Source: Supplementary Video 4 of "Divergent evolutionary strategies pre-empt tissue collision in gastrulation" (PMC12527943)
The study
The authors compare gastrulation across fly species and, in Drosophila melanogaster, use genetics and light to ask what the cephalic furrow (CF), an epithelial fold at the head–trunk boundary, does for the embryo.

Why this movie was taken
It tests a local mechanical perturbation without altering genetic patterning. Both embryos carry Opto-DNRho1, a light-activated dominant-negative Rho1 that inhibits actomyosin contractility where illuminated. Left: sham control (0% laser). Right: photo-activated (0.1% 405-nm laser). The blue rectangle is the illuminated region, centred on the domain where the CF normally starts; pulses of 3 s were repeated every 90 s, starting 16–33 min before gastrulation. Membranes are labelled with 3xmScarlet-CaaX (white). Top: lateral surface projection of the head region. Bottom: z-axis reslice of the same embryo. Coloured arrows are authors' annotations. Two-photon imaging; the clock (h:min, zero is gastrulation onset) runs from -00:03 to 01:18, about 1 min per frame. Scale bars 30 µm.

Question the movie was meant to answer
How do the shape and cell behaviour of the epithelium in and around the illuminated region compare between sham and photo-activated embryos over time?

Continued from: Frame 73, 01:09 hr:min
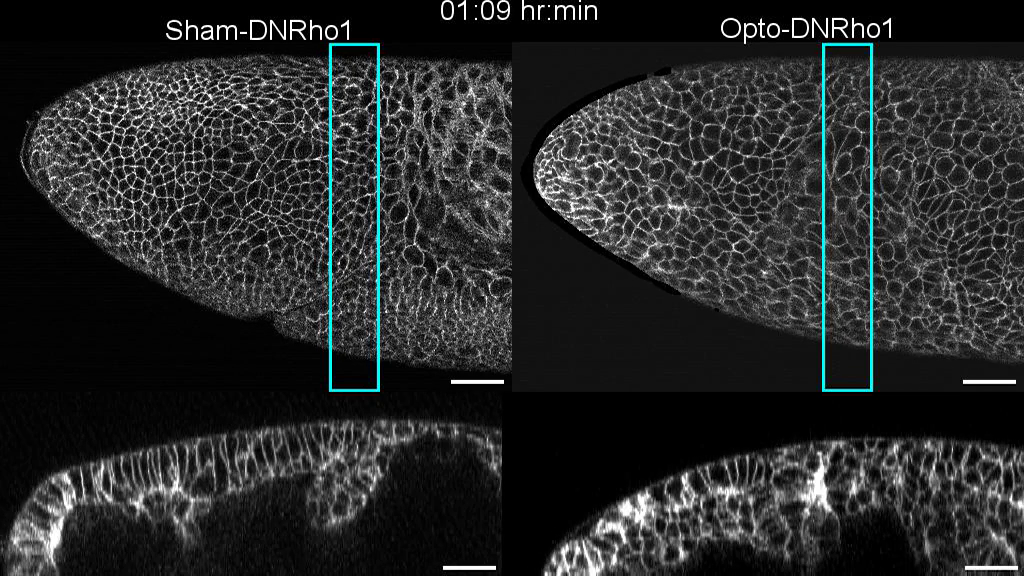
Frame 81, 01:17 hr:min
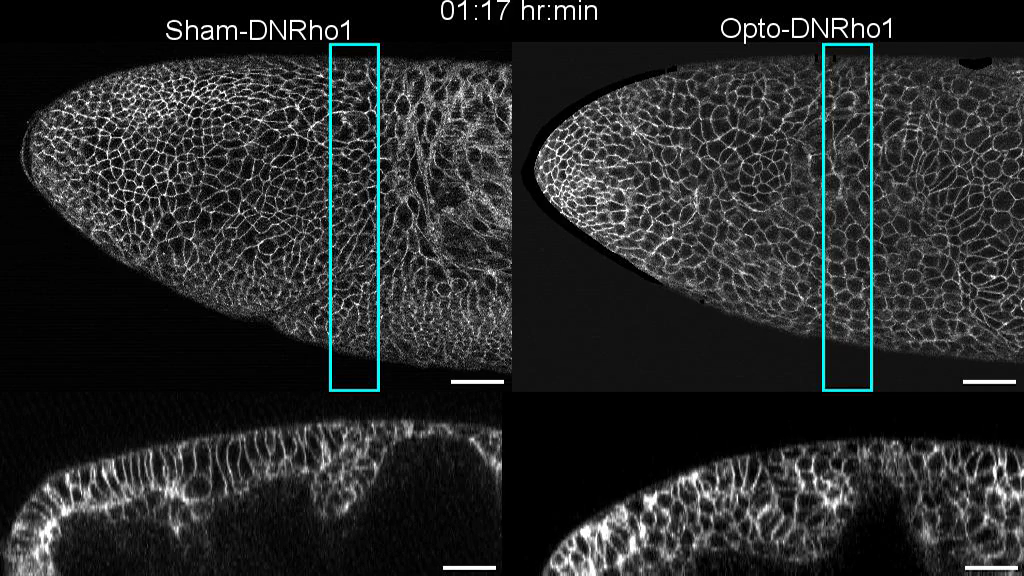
The photo-activated epithelium is losing the upright seam within its internalized tissue. The seam shortens from about 01:12, tilts toward the trunk, and by 01:17 breaks into scattered bright membrane contacts among small polygonal cells. The internalized cells remain, but as a broad, multilayered mass continuous with the crowded tissue under the head. Unfolding, division or rearrangement of these cells, or a shifted section could all explain this. Just behind the mass, yolk reaches closer to the surface under a thinner, blurred layer, so cells there have probably shortened. The band's slanted apices become rounder, more regular polygons, strengthening the case that strain is easing there, while farther back some trunk apices stay elongated.

In the sham, the internalized strip slims and shortens slightly but still projects into the yolk beside a single columnar head sheet. Its surface seam lies about 10 µm nearer the head than at 00:51, and head cells ahead of the box have moved headward throughout. This fits the start of retraction; in wild type the CF unfolds and leaves no trace (PMC12527948). Oblique sectioning remains possible. The mid-head cluster persists.

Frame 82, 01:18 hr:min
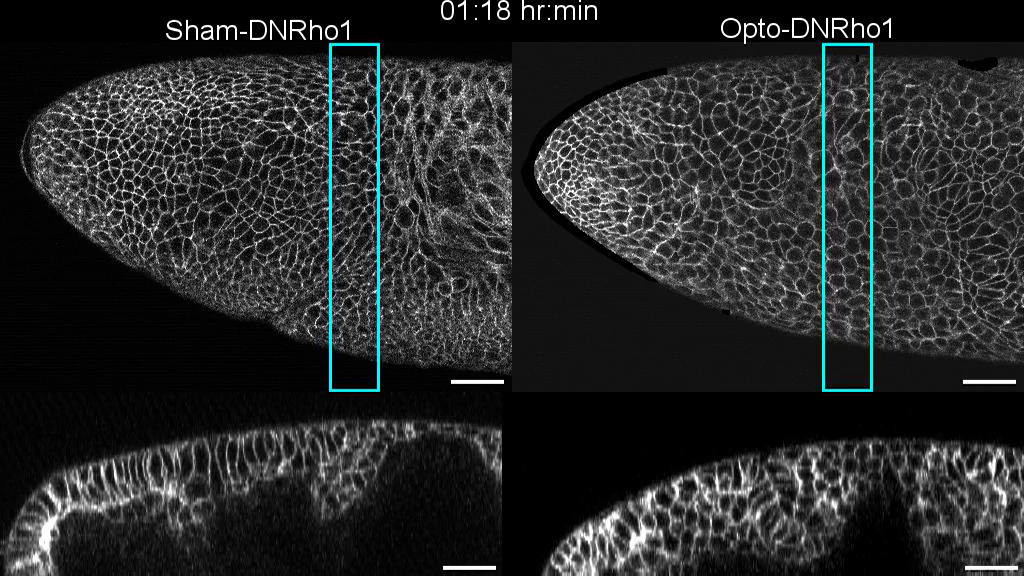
Neither epithelium changes its organization in this last minute. In the photo-activated embryo, the internalized cells remain a broad, multilayered mass under a smooth surface, and the upright seam does not return. Just behind the mass, the yolk now forms a sharper peak beneath a short surface layer whose membranes are better resolved, supporting my view that cells there are short. Band apices stay mostly rounded polygons, with no new groove. The sham strip still projects into the yolk beside its columnar head sheet, and one minute cannot test for retraction.

Overall, inhibiting Rho1 locally abolished timely initiation. Instead the sheet folded twice, first at the band's anterior edge from 00:08 beside rounding cells, then at its trunk edge from about 00:26 with a brief outer notch, while the trunk sheet moved some 35 µm headward against a nearly stationary head. This makes compressive buckling the better reading, though force was not measured and residual contractility is not excluded. The late difference in order is weaker evidence: the sham section ends beneath probable amnioserosa, while the other crosses multilayered trunk, and there is one embryo of each.

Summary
The early embryo is one sheet of columnar cells around yolk. Initiator cells at the head–trunk boundary normally shorten and sink, probably through Rho1-dependent lateral contractility, and draw their neighbours into a fold. Both sheets are smooth at -00:03. Sham initiators drop inward from about 00:00, form a deep lobe by 00:12–00:17, and leave the invaginated tissue as an ordered strip, clear at 01:03 and shorter by 01:18. Sham head cells move toward the furrow until about 00:22, then back headward from about 00:28, so slow retraction is likely.

The photo-activated band makes no timely furrow. From 00:08 the sheet buckles at the band's anterior edge, beside cells rounding for mitosis, and by about 00:20 this is a closed, two-walled lobe. A second fold opens a small outer notch at the band's trunk edge from about 00:26, shifts headward, and is covered over by about 00:42, its cells probably staying inside. Divisions are visible in both embryos. By 01:18 the internalized tissue is a broad, multilayered mass.

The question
Largely answered for onset. Initiation fails where Rho1 is inhibited: at 00:06 only sham cells have sunk. The photo-activated lobe starts later, off the band's centre, and becomes about as deep as the sham's by 00:17–00:22. Its cause is probably compression: from 00:06 to 00:36 the trunk sheet behind the band moves roughly 35 µm headward while head cells just ahead move a few micrometres, and this flow stops as the second fold closes. *btd* RNAi embryos in the same study form a similar bulge between about 00:07 and 00:12. Limits: one embryo each, different section orientation late on, no myosin or force readout, and no illuminated control lacking the tool.

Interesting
1. The two photo-activated folds lie at the anterior and trunk edges of the illuminated band. A soft–stiff boundary might buckle, or cells with intact contractility might fold there. Position: fairly sure; cause: unsure. Shift or widen the illuminated band, image myosin, and block mitosis or germband extension. In *btd* mutants, removing mitotic domains with *stg* suppresses ectopic folds (PMC12527948).

2. Head cells fan and bulge basally away from the furrow in both embryos at 00:17, alongside rounded cells. Mitotic domains may deform the sheet without initiators. Moderately sure. Label chromosomes, and test string (cdc25) mutants, whose cells do not enter these mitoses.

3. At 00:42 photo-activated head cells are shorter with broader apices than the sham's small apices and columns, and the sham head sheet then thickens further as it moves headward. Altered head tension, later division or a staging difference could explain this. The difference is visible, but its meaning is uncertain. Track cell height, area and division times in stage-matched embryos, and measure recoil after laser cuts.

